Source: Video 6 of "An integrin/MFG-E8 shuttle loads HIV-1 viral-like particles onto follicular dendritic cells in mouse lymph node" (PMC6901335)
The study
The authors inject fluorescent antigens near the inguinal lymph node of mice and use intravital two-photon imaging to follow them among subcapsular sinus macrophages (SCSMs), B cells and the follicular dendritic cell (FDC) network. Antigens are HIV-1 virus-like particles (NL4.3-GFP, non-replicating) or immune complexes of phycoerythrin and anti-PE antibody (ICPE).

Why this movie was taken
To view the region between SCSMs and FDCs in living nodes after antigen injection. Segments play in sequence and the colours change. First, 3 h after ICPE: SCSMs white (injected CD169 antibody), FDCs green (CD21/35 antibody), ICPE red, B cells transferred the day before blue. Then, 6 h after NL4.3-GFP: particles green, FDCs red (CD21/35), no separate macrophage stain listed; next a zoom, and last a deeper follicular area. Arrows and on-screen titles were added by the authors. Clock is h:min:s, probably separate for each segment; scale bar 20 µm in the first and last segments. Mouse strain for this movie is not stated.

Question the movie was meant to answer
How are SCSMs, FDCs and the injected antigen arranged relative to each other, and does this change over time?

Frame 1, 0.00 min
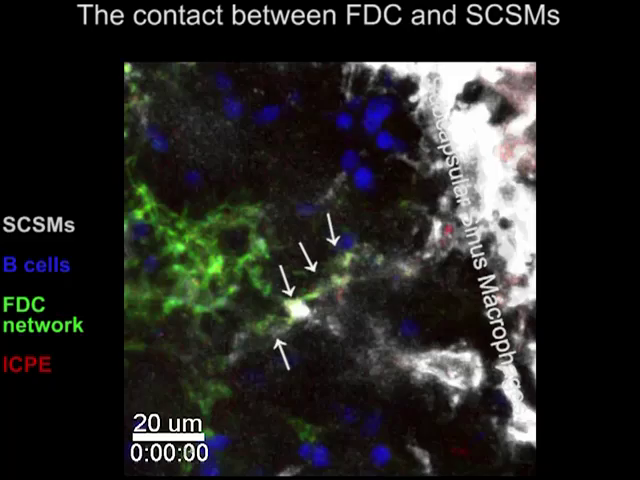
The lymph node follicle is set up here to move antigen from its lymph-facing border to the stromal cells that store it. From other work, SCSMs catch immune complexes and particles from lymph and extend processes into the follicle. B cells pick up complexes there through complement receptors (CD21/35) and carry them to FDCs, which hold antigen on their own CD21/35 and Fc receptors for later B cell selection. The movie asks whether SCSMs and FDCs also come close enough for a more direct route.

Three hours after ICPE injection, the CD169-labelled macrophages form a dense layer along the sinus, with some labelled processes and cell bodies deeper in the follicle. The FDCs form a reticular mesh roughly 40–50 µm away. The gap is not empty: at the arrows, a CD21/35-positive strand extends from the mesh toward the sinus and overlaps CD169 signal, most strongly at one bright spot. This fits contact between the two cell types, though light microscopy cannot prove that membranes touch, and B cells also carry CD21/35. ICPE is sparse, mostly in or beside the macrophage layer, with a faint deposit near the strand, so little is evident on the FDC mesh. Transferred B cells are scattered through the follicle, several clustered beneath the sinus; one frame cannot show whether they carry antigen.

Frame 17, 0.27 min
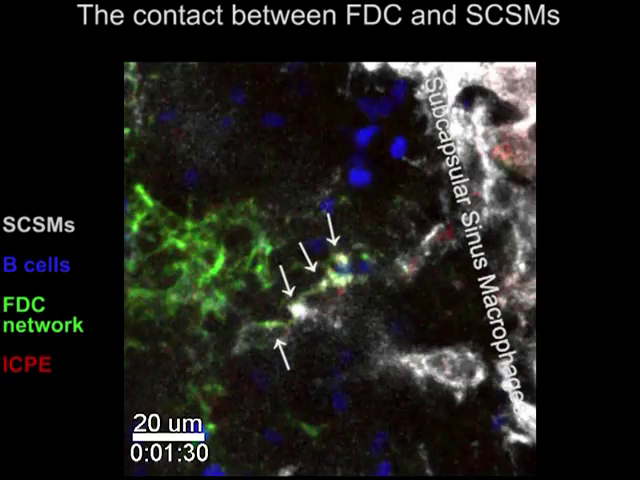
The link between macrophages and FDCs lasts through these 90 seconds (movie clock) while B cells move around it, as expected if it belongs to a fairly stable stromal and macrophage scaffold rather than a passing cell. The CD21/35-positive strand keeps its course, and the spot of strong overlap with CD169 stays in place. At the sinus-side end of the strand, B-cell signal now sits within a ring of CD21/35 and CD169 signal. A B cell has probably moved in against the processes or come into the focal plane, so some of the CD21/35 there could be its own.

ICPE remains beside the macrophage layer and below the strand, with a little on the CD169-labelled process between them. That places antigen along a possible route, but no deposit visibly travels to the FDCs. Several B cells shift by a few micrometres while others barely move. The macrophage layer dims by roughly a third. Bleaching of the injected CD169 label or a small focus change explains this better than macrophages losing CD169, because the same label fades just as steadily in a companion ICPE movie.

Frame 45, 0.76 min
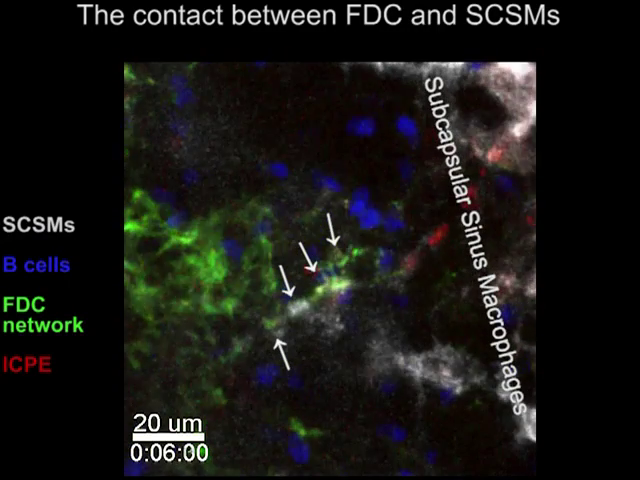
The strand between the macrophages and the FDC mesh outlasts the B cells passing it, which strengthens the view that it is part of the resident scaffold. Over these 4.5 minutes its CD21/35 and CD169 overlap stays along the same line, though the bright spot weakens. The ring at its sinus-side end remains when B-cell signal largely leaves its centre, then some returns. That makes my earlier suggestion that the ring's CD21/35 came from an enclosed B cell less likely.

B cells crawl through the gap, the brightest group ending about 10 µm further along the sinus border, closer to the strand. They are probably surveying these surfaces; none visibly carries ICPE away.

ICPE stays on the process near the sinus and stands out more as CD169 fades. A speck appears beside the strand, but its path cannot be followed. The macrophage layer drops to less than half its earlier signal as the FDC mesh blurs slightly. Bleaching of the CD169 label and tissue drift in depth probably both contribute, and the loss of overlying CD169 signal explains part of the ICPE change.

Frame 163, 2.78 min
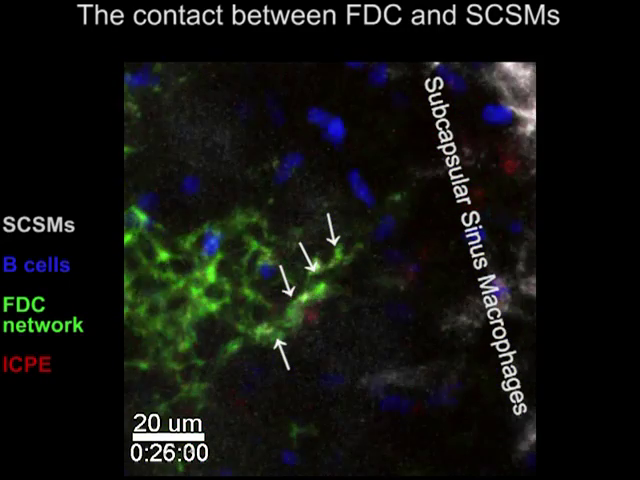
The FDC side of the link now dominates: over these 20 minutes the CD21/35-positive strand stays near the arrows and increasingly looks like an extension of the mesh, whose open reticular pattern sharpens. That favours an FDC process over CD21/35 on passing B cells. CD169 along it fades gradually, as it does at the sinus and on the deeper macrophage cell body, which falls to about a fifth of its brightness. Bleaching of the CD169 label together with drift in depth fits this better than macrophages withdrawing. Part of the sinus layer stays bright, so bleaching alone is not enough, and retraction cannot be excluded. The ring I treated as lasting opens into separate branches, so it was probably a section through branching processes.

B cells turn over rapidly in the gap, some elongated as crawling lymphocytes are, and a few lie within the mesh. One overlaps the ICPE near the sinus for about 1.5 minutes; its signal then disappears while the ICPE stays, so no carriage is seen.

ICPE on the sinus-side process brightens until about 13 minutes, then dwindles. The deposit beneath the strand was already present earlier; it nearly vanishes at about 9–11 minutes, returns by 17 minutes and keeps beside the strand as both shift. A changing focal plane explains that better than fresh delivery to the FDCs.

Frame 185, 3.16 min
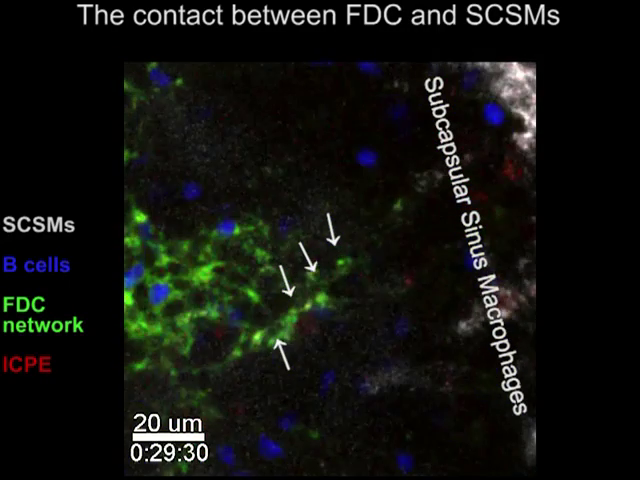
B cells patrol the follicle in stop-and-go fashion here, while the FDC strand and its antigen stay behind. One transferred B cell crawls from the open follicle to the mesh edge, about 25 µm in 3.5 minutes (movie clock). It stretches as it turns, then rounds up, at a pace typical of follicular B cells in other work. A neighbour toward the sinus shortens from elongated to round, and another against the macrophage layer barely moves.

The CD21/35-positive strand breaks into beads and lies a few micrometres deeper. The mesh also changes pattern, so a shifting optical section is likelier than the FDC process breaking, though remodelling is possible. Small CD169-overlapping flecks persist, keeping contact plausible.

The ICPE beneath the strand stays beside it and shifts with it, which suggests retention by a resident cell or process. A B cell appears alongside late on, without visible pickup. Faint ICPE within the mesh is too weak to show delivery.

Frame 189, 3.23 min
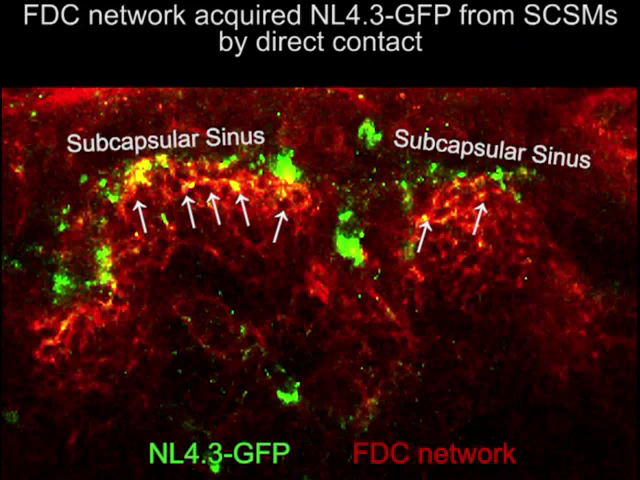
The follicle's antigen-storing edge lies directly against its antigen-catching border in this new segment, a different node field 6 h after NL4.3-GFP injection. Two FDC networks, probably of neighbouring follicles, form caps beneath the sinus. Viral particles line the sinus side and overlap CD21/35 signal at the arrows, mostly in the outermost part of the mesh. Much of the deeper mesh carries little GFP. That gradient fits particles entering from the sinus and being held on the first FDC processes they reach, probably through complement or other receptors.

The large GFP clumps at the sinus and between the networks are probably particle-laden macrophages, but no macrophage marker confirms this. Another clump and scattered specks lie deeper, so some particles have travelled further or arrived by another route.

The title's "direct contact" remains the authors' interpretation: overlap could also mean adjacent membranes, CD21/35-bearing B cells delivering particles, or free diffusion. The antigen, time and labels differ, so this is not a later stage of the ICPE sequence.

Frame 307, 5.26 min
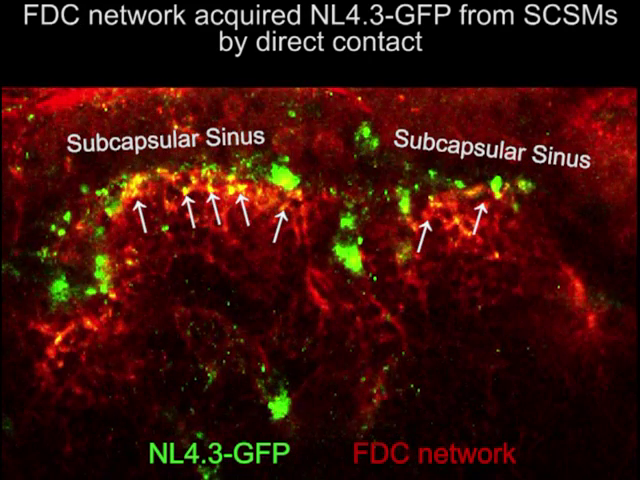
The FDCs keep their viral particles at the sinus-facing edge throughout this interval, which fits antigen held by receptors on a fixed stromal scaffold. NL4.3-GFP still overlaps CD21/35 along the outer cap at most arrows, although the dense patch at one end thins and individual spots come and go. Overlap becomes clearer on the neighbouring cap, but no particle can be followed from a clump onto the mesh, so transfer itself is not seen.

The large GFP-filled bodies beside and between the networks barely move, which supports particle-laden resident macrophages over migrating B cells. Cell-sized gaps in the cap, rimmed by CD21/35 and some GFP, probably hold unlabelled lymphocytes, which could touch the displayed particles.

The deeper mesh of the second network fades while a CD21/35-positive strand emerges at its far flank. Such broad change suggests a shifting focal plane rather than FDC remodelling, and could also explain the altered overlap.

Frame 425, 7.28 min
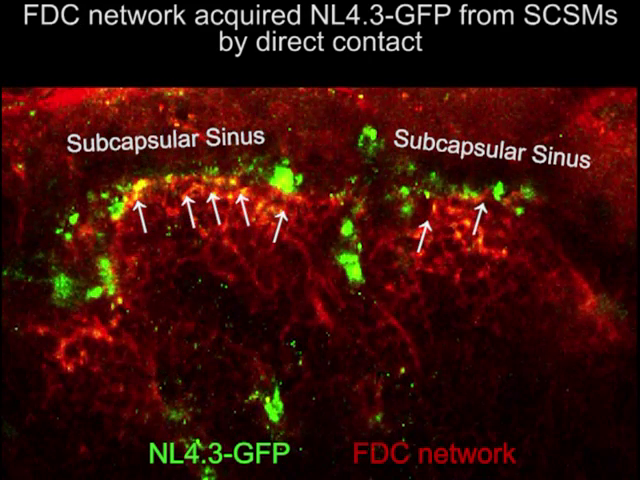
The boundary between particle-rich sinus cells and the particle-poor FDC mesh becomes clearer here, so the FDCs seem to hold NL4.3-GFP mainly in a thin rim. Overlap with CD21/35 persists along the first cap, strongest at its outer shoulder, but thins at the middle arrows. On the second network it dwindles, leaving GFP on the sinus side and nearly bare mesh beneath. Particles could have been removed or internalised, but that network's deeper mesh also reappears while its flank strand dims. This supports my earlier focal-shift reading and means the arrowed contacts depend partly on optical section.

CD21/35-lined, cell-sized loops become more distinct below the first cap, probably FDC processes around unlabelled B cells. The large GFP-filled bodies hold their places; the deep one tapers without migrating, as a resident phagocyte might. Fine GFP specks in the follicle differ from frame to frame, so they may ride on moving cells or drift freely, but none can be traced to the FDCs.

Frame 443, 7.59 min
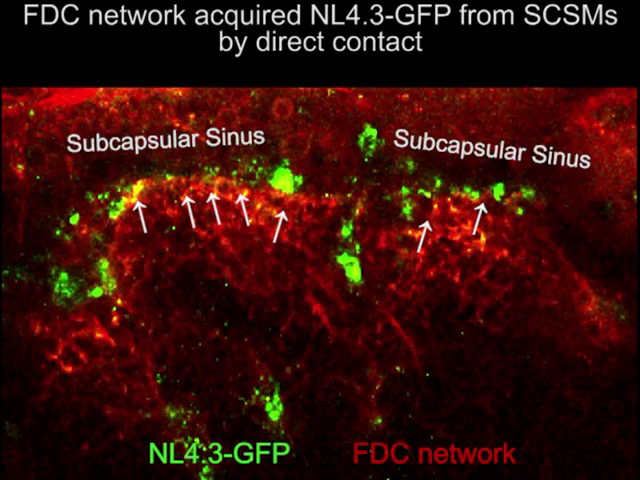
The FDCs keep viral particles on their outermost processes, and the antigen barely redistributes over this short interval. NL4.3-GFP overlaps CD21/35 most steadily at the outer shoulder of the first cap, while smaller spots along its crest vary, as expected for retained particles in a slightly shifting optical section.

More of the second network's deeper mesh comes into view, with a few overlap spots below its sinus edge. My previous note's option that particles there had been removed or internalised now looks less likely. These spots could be particles held on FDC processes, but B cells lying against the mesh could also carry them.

The GFP-filled bodies stay in place. The deep one looks more granular, like separate clusters of particles, which fits compartments inside a phagocyte, probably a macrophage. A faint ring of signal in the CD21/35 channel emerges on the sinus side, perhaps a labelled cell entering the focal plane. No particle is seen passing from these bodies to the FDCs.

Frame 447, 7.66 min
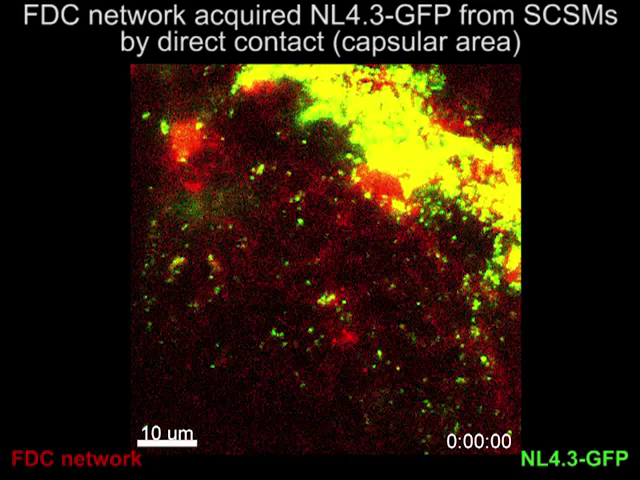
Cells at the node's capsular side have concentrated viral particles into a dense band here, as expected where macrophages filter lymph. This zoom opens a new segment with its clock at zero, so the jump in signal is not redistribution since the last frame. NL4.3-GFP and CD21/35 signals overlap through most of a band roughly 10–20 µm thick. Macrophages packed with particles and pressed against FDC processes could produce this, but so could macrophages that took up the CD21/35 antibody, or autofluorescence. The overlap is saturated, so it cannot show contact by itself.

The band's edges say more: a cell-sized CD21/35-rich patch with little GFP abuts it, with a few particles at its border. That could be an FDC portion or a B cell beside the store.

Small GFP spots, some overlapping CD21/35, become sparser away from the band. They probably represent particle clusters on fine processes or B cells. Only their movement, or lack of it, can help separate these options.

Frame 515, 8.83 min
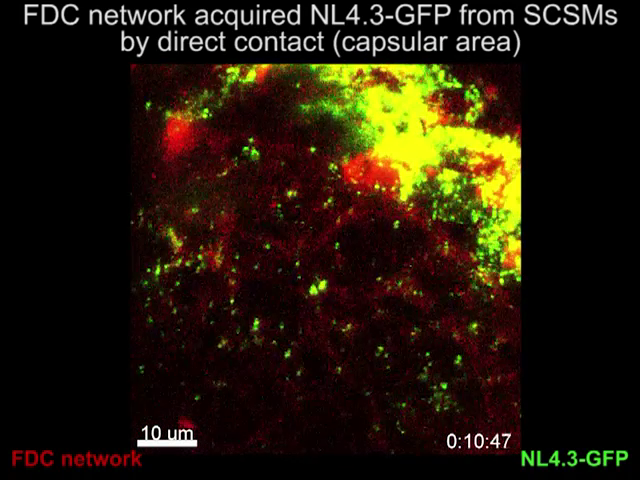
The cells holding viral particles stay put over these 11 minutes (movie clock), which fits resident macrophages and stromal cells better than migrating carriers. The CD21/35-rich patch keeps its place against the particle-laden band, favouring an FDC portion or another sessile cell over a crawling B cell. GFP spots at its border vary, but none visibly passes into it.

A faint CD21/35 meshwork emerges below, surrounding a particle-poor space about 15 µm wide with a few GFP spots along its rim. These are probably fine FDC processes displaying particles around one or two unlabelled lymphocytes. One GFP pair further into the follicle stays within about 2 µm, as expected if it is held on a process; most other specks change too much to follow.

A smaller CD21/35-bright body shifts several micrometres, elongates and vanishes, perhaps a labelled B cell leaving the plane. The band thins at one flank and looks more granular, but deeper spots become clearer, so focal drift is likelier than macrophages unloading antigen.

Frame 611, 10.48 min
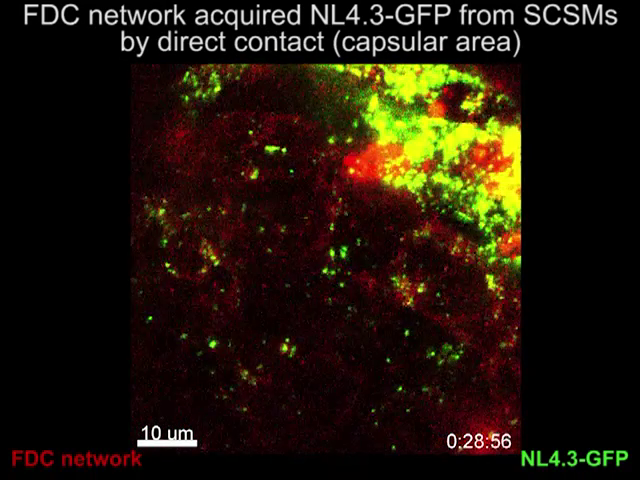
The particle-laden macrophages and neighbouring FDC processes probably form a lasting interface here, with antigen displayed around its edge. Over these 18 minutes (movie clock) the CD21/35-rich patch keeps its place while NL4.3-GFP clusters become visible along its inner border. A GFP-rich tongue briefly divides the patch in two before it rejoins. That fits interleaved processes, and particles may be passing across, but none can be followed.

The saturated band resolves into micrometre-sized clusters, as expected of particles in phagocyte compartments or on membrane folds. It also dims and develops a gap, so focal drift or bleaching is as likely as antigen release.

The particle-poor space beneath the patch persists, and a fine CD21/35-positive ridge separates it from a second space that becomes clear about 10 µm away along the band. Along the edge of this second space CD21/35 overlaps clusters of GFP spots, probably on FDC processes around another unlabelled lymphocyte. The GFP pair I described as held within 2 µm creeps about 6 µm toward the band and breaks up; other clusters shift several micrometres too. This is far slower than B-cell crawling, favouring slow tissue or process movement over carriage by a migrating cell.

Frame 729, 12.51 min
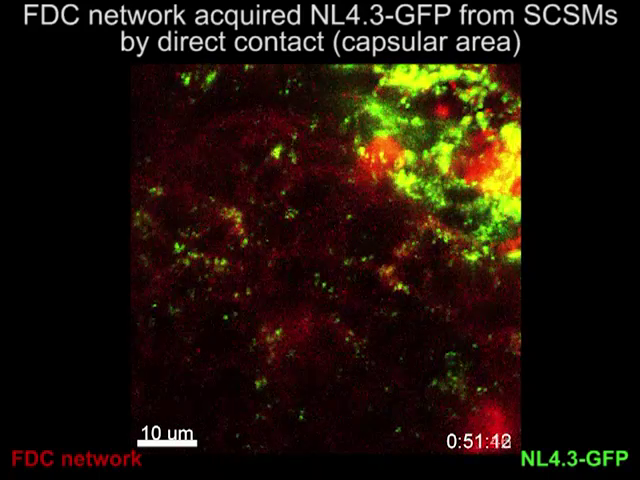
FDC processes probably wrap follicular lymphocytes and display particles at their surface, while other cells crawl past. Over these 22 minutes (movie clock), the rim of the second particle-poor space, farther along the band than the one under the CD21/35-rich patch, closes into a loop about 10 µm wide. NL4.3-GFP overlaps CD21/35 along it, and its upper edge reaches the band's particle clusters. A similar loop appears deeper in the follicle. Both then open into arcs: an enclosed B cell may have left, the processes may have shifted, or the plane may have moved. The loop offers a plausible bridge to the macrophages, but no particle visibly crosses.

Early on, an elongated CD21/35-bright cell parts from the patch and travels about 14 µm into the follicle in just over a minute, then fades out. Another crosses farther away at a similar 12–13 µm/min. These are probably labelled B cells, whose speed averages about 8 µm/min in other work (PMC9627044); neither shows GFP, so neither visibly carries particles. The patch becomes smaller once the first has left.

Within the band, two rounded CD21/35-channel bodies stay put and become more distinct as GFP between them thins. Macrophages holding antibody, or autofluorescence, are as plausible as FDC membranes. GFP stays saturated at one flank, so uniform bleaching alone cannot explain the thinning.

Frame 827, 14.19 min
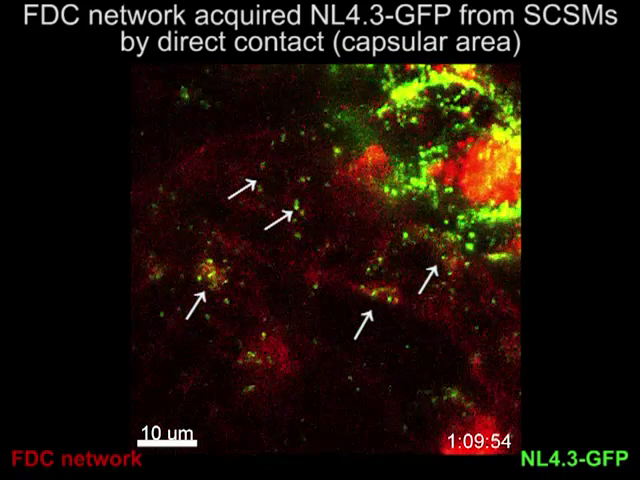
The FDCs probably keep particles on a fine, flexible scaffold: over these 19 minutes (movie clock), CD21/35-positive arcs below the band fade, then re-form around a particle-poor space, with NL4.3-GFP spots along them. The opening I described was therefore temporary, making the permanent departure of an enclosed B cell unnecessary to explain it. A CD21/35 strand also emerges along the lower rim and extends over 15 µm into the follicle, as expected of an FDC process. The arch briefly links it to the particle-laden band, then weakens; no particle visibly crosses.

Farther into the follicle, scattered GFP spots end as a compact, CD21/35-overlapping cluster about 5 µm wide. Gathering processes or a B cell could explain this.

In the band, GFP between the two CD21/35-channel bodies thins further, while the larger body widens and brightens. Particles on the sinus side form a curved layer around a dark space, perhaps lining a cell or sinus surface. Focal drift probably contributes, so antigen loss remains unproven.

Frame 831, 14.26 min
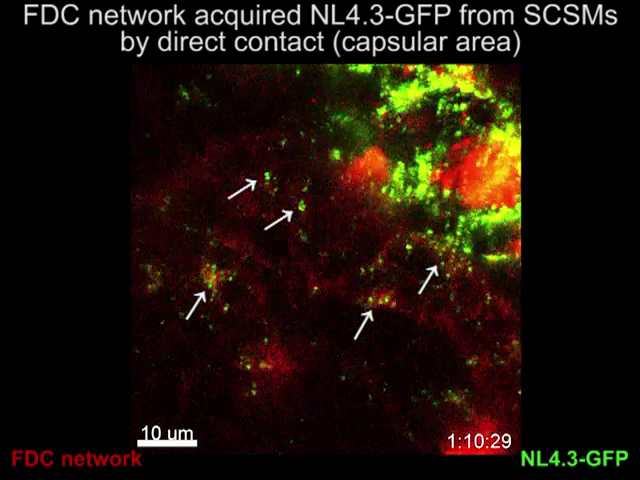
The sessile antigen-holding cells keep their arrangement, and only fine detail changes over these 35 seconds (movie clock). The two CD21/35-channel bodies stay in place, and NL4.3-GFP clusters at the follicular arrows remain within about 1–2 µm of their earlier positions. That is expected of particles tethered to processes in gently moving tissue; a crawling B cell could cover more ground, though a paused one could not be excluded.

Where the arch around the particle-poor space meets the particle-laden band, GFP spots become denser and overlap faint CD21/35 signal. Macrophage and FDC processes may interleave there, but the spots cannot be matched individually, so passage is not shown. The CD21/35 strand below largely fades while its particle cluster stays, so the 15 µm FDC process I inferred is less secure. GFP between the two bodies and in the sinus-side layer also looks denser, so the earlier thinning need not mean lost antigen; such quick, widespread changes favour a shifting optical section over transfer.

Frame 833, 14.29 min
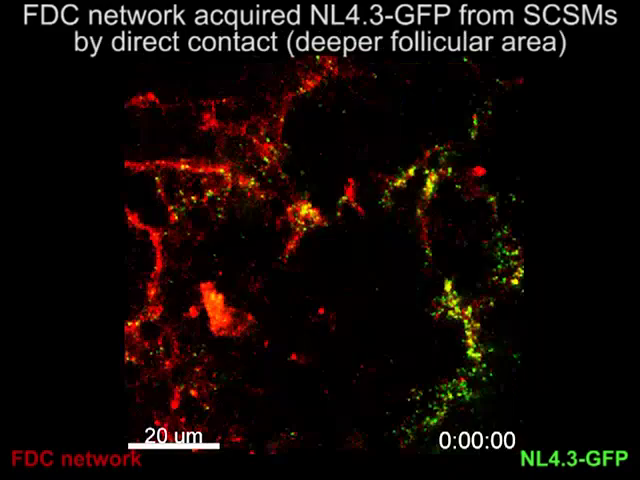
The FDCs deeper in the follicle also appear to hold viral particles, but only some of their processes are well loaded. This is a new segment with its clock at zero, so nothing has moved inward since the last frame. NL4.3-GFP forms closely spaced dots along CD21/35-positive branches on one side of the field and at a compact node about 8 µm wide, as expected of particles held by receptors on FDC processes. Strands on the opposite side are rich in CD21/35 but carry few particles, so receptor abundance alone does not explain loading; access to a particle source probably matters too.

The large dark spaces between branches, some about 30 µm across, probably hold unlabelled B cells. Beside the loaded branches, GFP specks with little CD21/35 could sit on B cells, macrophages or unlabelled processes. A solid CD21/35-channel body nearly free of GFP could be an FDC body or a macrophage. No SCSM layer is identifiable here, so this plane shows where particles are, not the "direct contact" in the title.

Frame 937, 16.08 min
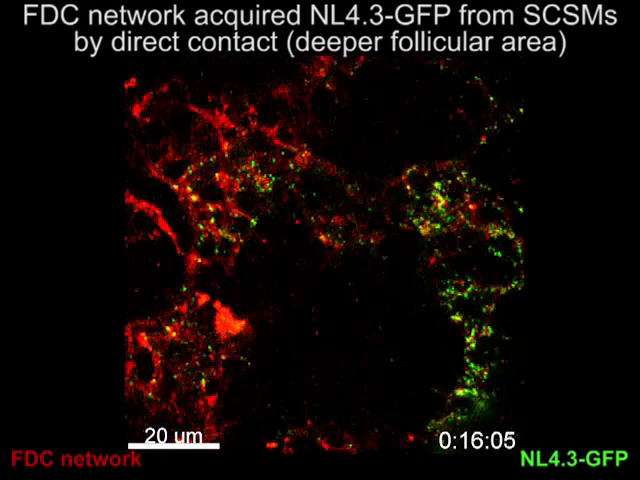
The FDCs hold the viral particles on a scaffold that keeps its overall layout while its fine processes rearrange around neighbouring cells. By about 4–6 minutes (movie clock), the compact particle-rich node gives way to a CD21/35-positive strand roughly 35 µm long, dotted with NL4.3-GFP, that joins the two sides of the network. It then bends, branches and breaks into faint spots by 13 minutes. Moving B cells may push flexible processes about, but a drifting plane could also cut through a lasting sheet. One minute of this (6:45–7:47) is shown twice, so it is a single change.

The heavily loaded branches stay loaded. Where the strand met them, a dense particle cluster overlapping CD21/35 appears from about 11 minutes and at 14.5 minutes outlines a loop about 9 by 16 µm, probably processes around one or two unlabelled lymphocytes. On the opposite side, thick strands give way to a mesh with more GFP dots. The unequal loading I described is therefore partly a matter of optical section; no inward delivery of particles is seen.

The solid CD21/35-channel body stays put and for about six minutes shows a rounded hollow 3–4 µm wide, perhaps a vacuole or nucleus. A resident phagocyte now seems likelier than an FDC body.

